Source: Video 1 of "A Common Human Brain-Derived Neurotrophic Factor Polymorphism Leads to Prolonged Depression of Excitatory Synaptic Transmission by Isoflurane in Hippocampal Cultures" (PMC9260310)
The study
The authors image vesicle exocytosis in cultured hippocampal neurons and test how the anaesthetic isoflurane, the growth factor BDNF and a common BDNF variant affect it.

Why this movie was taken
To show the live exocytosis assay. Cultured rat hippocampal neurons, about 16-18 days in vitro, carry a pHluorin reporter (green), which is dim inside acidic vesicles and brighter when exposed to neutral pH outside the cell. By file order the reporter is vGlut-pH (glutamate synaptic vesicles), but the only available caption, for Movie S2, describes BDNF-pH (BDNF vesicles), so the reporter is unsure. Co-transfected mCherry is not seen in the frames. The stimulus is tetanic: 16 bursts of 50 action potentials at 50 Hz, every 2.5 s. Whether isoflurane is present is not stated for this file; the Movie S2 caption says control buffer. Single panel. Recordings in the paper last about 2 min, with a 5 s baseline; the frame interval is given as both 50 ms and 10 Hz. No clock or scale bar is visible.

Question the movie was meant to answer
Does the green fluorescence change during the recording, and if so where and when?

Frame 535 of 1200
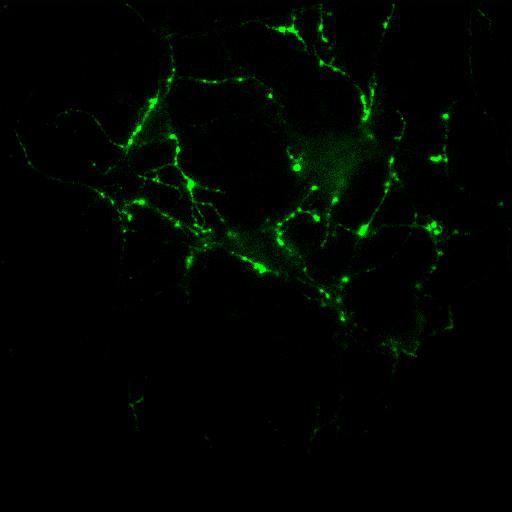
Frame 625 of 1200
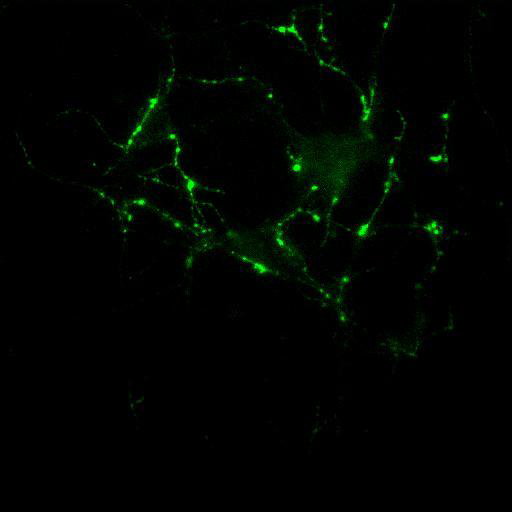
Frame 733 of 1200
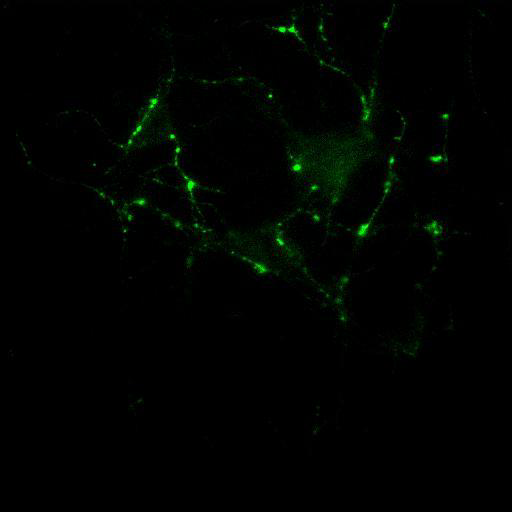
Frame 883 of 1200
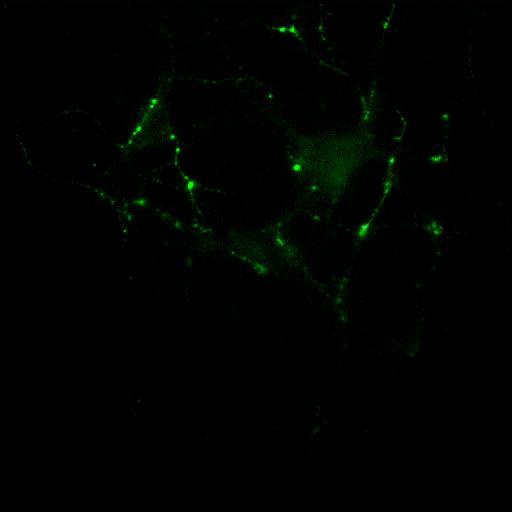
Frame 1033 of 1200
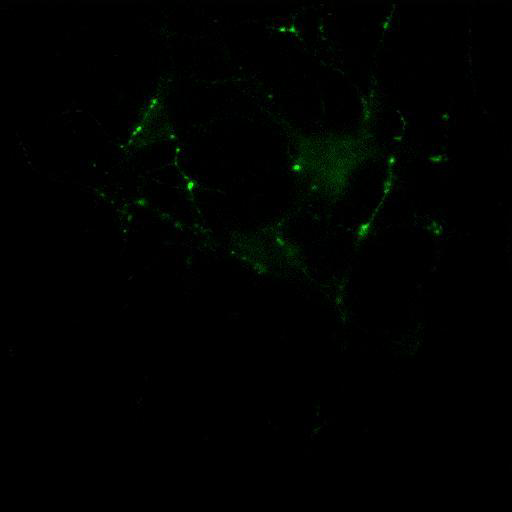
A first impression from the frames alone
One axon gains reporter during firing but barely requenches, while nearby axons return almost to rest. Seen: this axon is almost dark in frame 1, brightens with the bursts, and remains a continuous beaded line to frame 1198, when the loops and strings around it have nearly vanished. By my notes some of its sites keep 60-70% of their gain, whereas typical small boutons keep about 4%; the terminal swelling loses more than half. Established: pHluorin stays bright if it is left on the surface or sits in a vesicle that does not acidify. Inference: several sites on one process share the behaviour, so the defect or specialisation may belong to the axon or its parent cell, for example stalled endocytosis, weak proton pumping, high reporter expression or an unhealthy axon, rather than to single boutons. Clipping can delay apparent recovery of the brightest sites but does not easily explain its dimmer beads staying lit.

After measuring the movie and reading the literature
One nerve fibre stays lit after firing
After a train of electrical stimulation most release sites in this culture dim again within half a minute, but eight sites along one fibre dim several times more slowly and still hold about 40-70% of their gained light 75 seconds later; why is untested.

When these neurons fire, vesicles fuse with the surface and vGlut1-pHluorin lights up; as the protein is taken back and re-acidified the light goes out. The supplement identifies the recording as this reporter in control buffer. Sixteen burst steps can be detected, and about 75 s of recovery follow.

The first reader's fibre is real, but it is one fibre. All eight of its sites keep 41-70% of their gain at the end, while 69 unclipped sites elsewhere have a median of about zero. None of the 69 takes longer than 36 s to halve; six of the eight have not halved by 75 s. The thin line between the beads holds a median of 74%, against -6 to 8% on six other paths. Brightness, drift, frozen video blocks and gamma do not account for it. The black level is clipped, so controls may return less fully than they seem and absolute percentages are unsafe.

The fibre is slow rather than stuck: all eight sites are still falling. Five of 116 other sites also hold more than 35% of their gain, most of them clipped. Without the eight, retained sites are not grouped significantly in space.

The cause is untested. Surface and internal reporter were not separated, the axon was not traced to a cell, and the train was not repeated. Two tests that slow retrieval might have passed during the train did not reach significance: fall between bursts (P=0.21) and upward creep on the plateau (P=0.17). Slow endocytosis remains the best explanation, at about even odds, because neighbouring sites agree and the shaft is lit; slow re-acidification or a sick or damaged stretch would look similar.

Whether the whole axon is slow is also open. A bouton touching the fibre and the processes meeting its swelling recover fully. They may be crossing fibres; if they are branches, the fault is local.

The paper measures peaks and, in Fig 1D, averages of about 50 boutons; none of its figures, all viewed, separates recovery by axon. The idea is established: Armbruster and colleagues state that endocytosis time is cell-wide, varies significantly between neurons and slows with longer bursts (citing a 2011 paper I could not open). What is left is one striking contrast after a strong train: a clear but probably ordinary case of a known kind.

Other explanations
1. Slow re-acidification of retrieved vesicles: same light trace; a lit shaft is less expected. Untested. 0.15.
2. Sick, energy-starved or overloaded fibre, or one with local damage: would stall retrieval too. The large swelling argues for; normal early burst steps in four sites argue against. Recovering processes beyond the swelling would fit a local fault. Untested. 0.2.
3. Display (black clipping, gamma, codec, saturation): black clipping makes controls look more complete; a hidden pedestal of 10-40 grey levels gives worst-case control retention of 0.22-0.44, so absolute percentages are unsafe. Gain-matched controls still differ in time course. One site (118,402) jumps near frame 350 like a codec update, and its half-rise (29.4 s) and that of its neighbour (19.2 s) are late (control 10-90% range 5.2-13.4 s). 0.05 as the whole cause.
4. Boutons varying individually and lined up by chance: Moran I over all sites 0.43 (no permutation of 5000 reached it), but without the eight 0.09, P=0.11. So grouping rests on one fibre, chosen because it stood out. Isolated retained sites with recovering neighbours exist (0.40, 0.50, 0.53, 0.63, 0.81), mostly clipped ones. 0.07.
5. Several crossing processes rather than one axon: faint process before stimulation at the lower end and a gap near y 140-160. 0.03 as the whole cause.

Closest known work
Nearest opened: PMC3728620 (Armbruster et al. 2013; passages). It states that mean endocytosis time for 100 AP at 10 Hz 'is a cell-wide property that can vary significantly from neuron to neuron', citing Armbruster and Ryan 2011, and that endocytosis slows with longer bursts. Same: boutons sharing a recovery time that differs between cells. Left as new: only the size of the contrast between one fibre stretch and its neighbours in one field, after a much stronger 50 Hz train, with lit shaft; n = 1 fibre.
PMC3125437 (Armbruster and Ryan 2011, the primary source): attempted, not in open collection; known by title and citation only.
PMC5959719 (Chanaday and Kavalali 2018; passages opened): about 40% of single vGluT1-pHluorin events not retrieved within over 20 s, and slow reclustering over 60 s discussed; single events, not fibres compared.
PMC4117485 (Roether et al. 2014; passages opened): alkaline vesicle pool grows with stimulus number; bears on rival 1.
PMC4598626 (abstract listing only): newly exocytosed vesicle proteins disperse, stay confined to the bouton and recluster slowly.

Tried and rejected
Went against my reading: fall between bursts not different (P=0.21); plateau climb not different (P=0.17; my earlier draft used it as support and this is withdrawn); remaining sites not grouped by position (P=0.11); bouton 36 and sites and shaft beside the swelling recover; two upper sites rise late; isolated retained sites elsewhere.
Rejected artefacts: drift, frozen blocks, gamma, brightness (gain-matched controls), clipping as sole cause (six of eight sites unclipped). Not fully rejected: black-level clipping as a bias on absolute values.
Video 2 cannot serve as a repeat. Searches on energy failure, axon-to-axon differences and stranded reporter gave no closer match in the titles and openings listed.

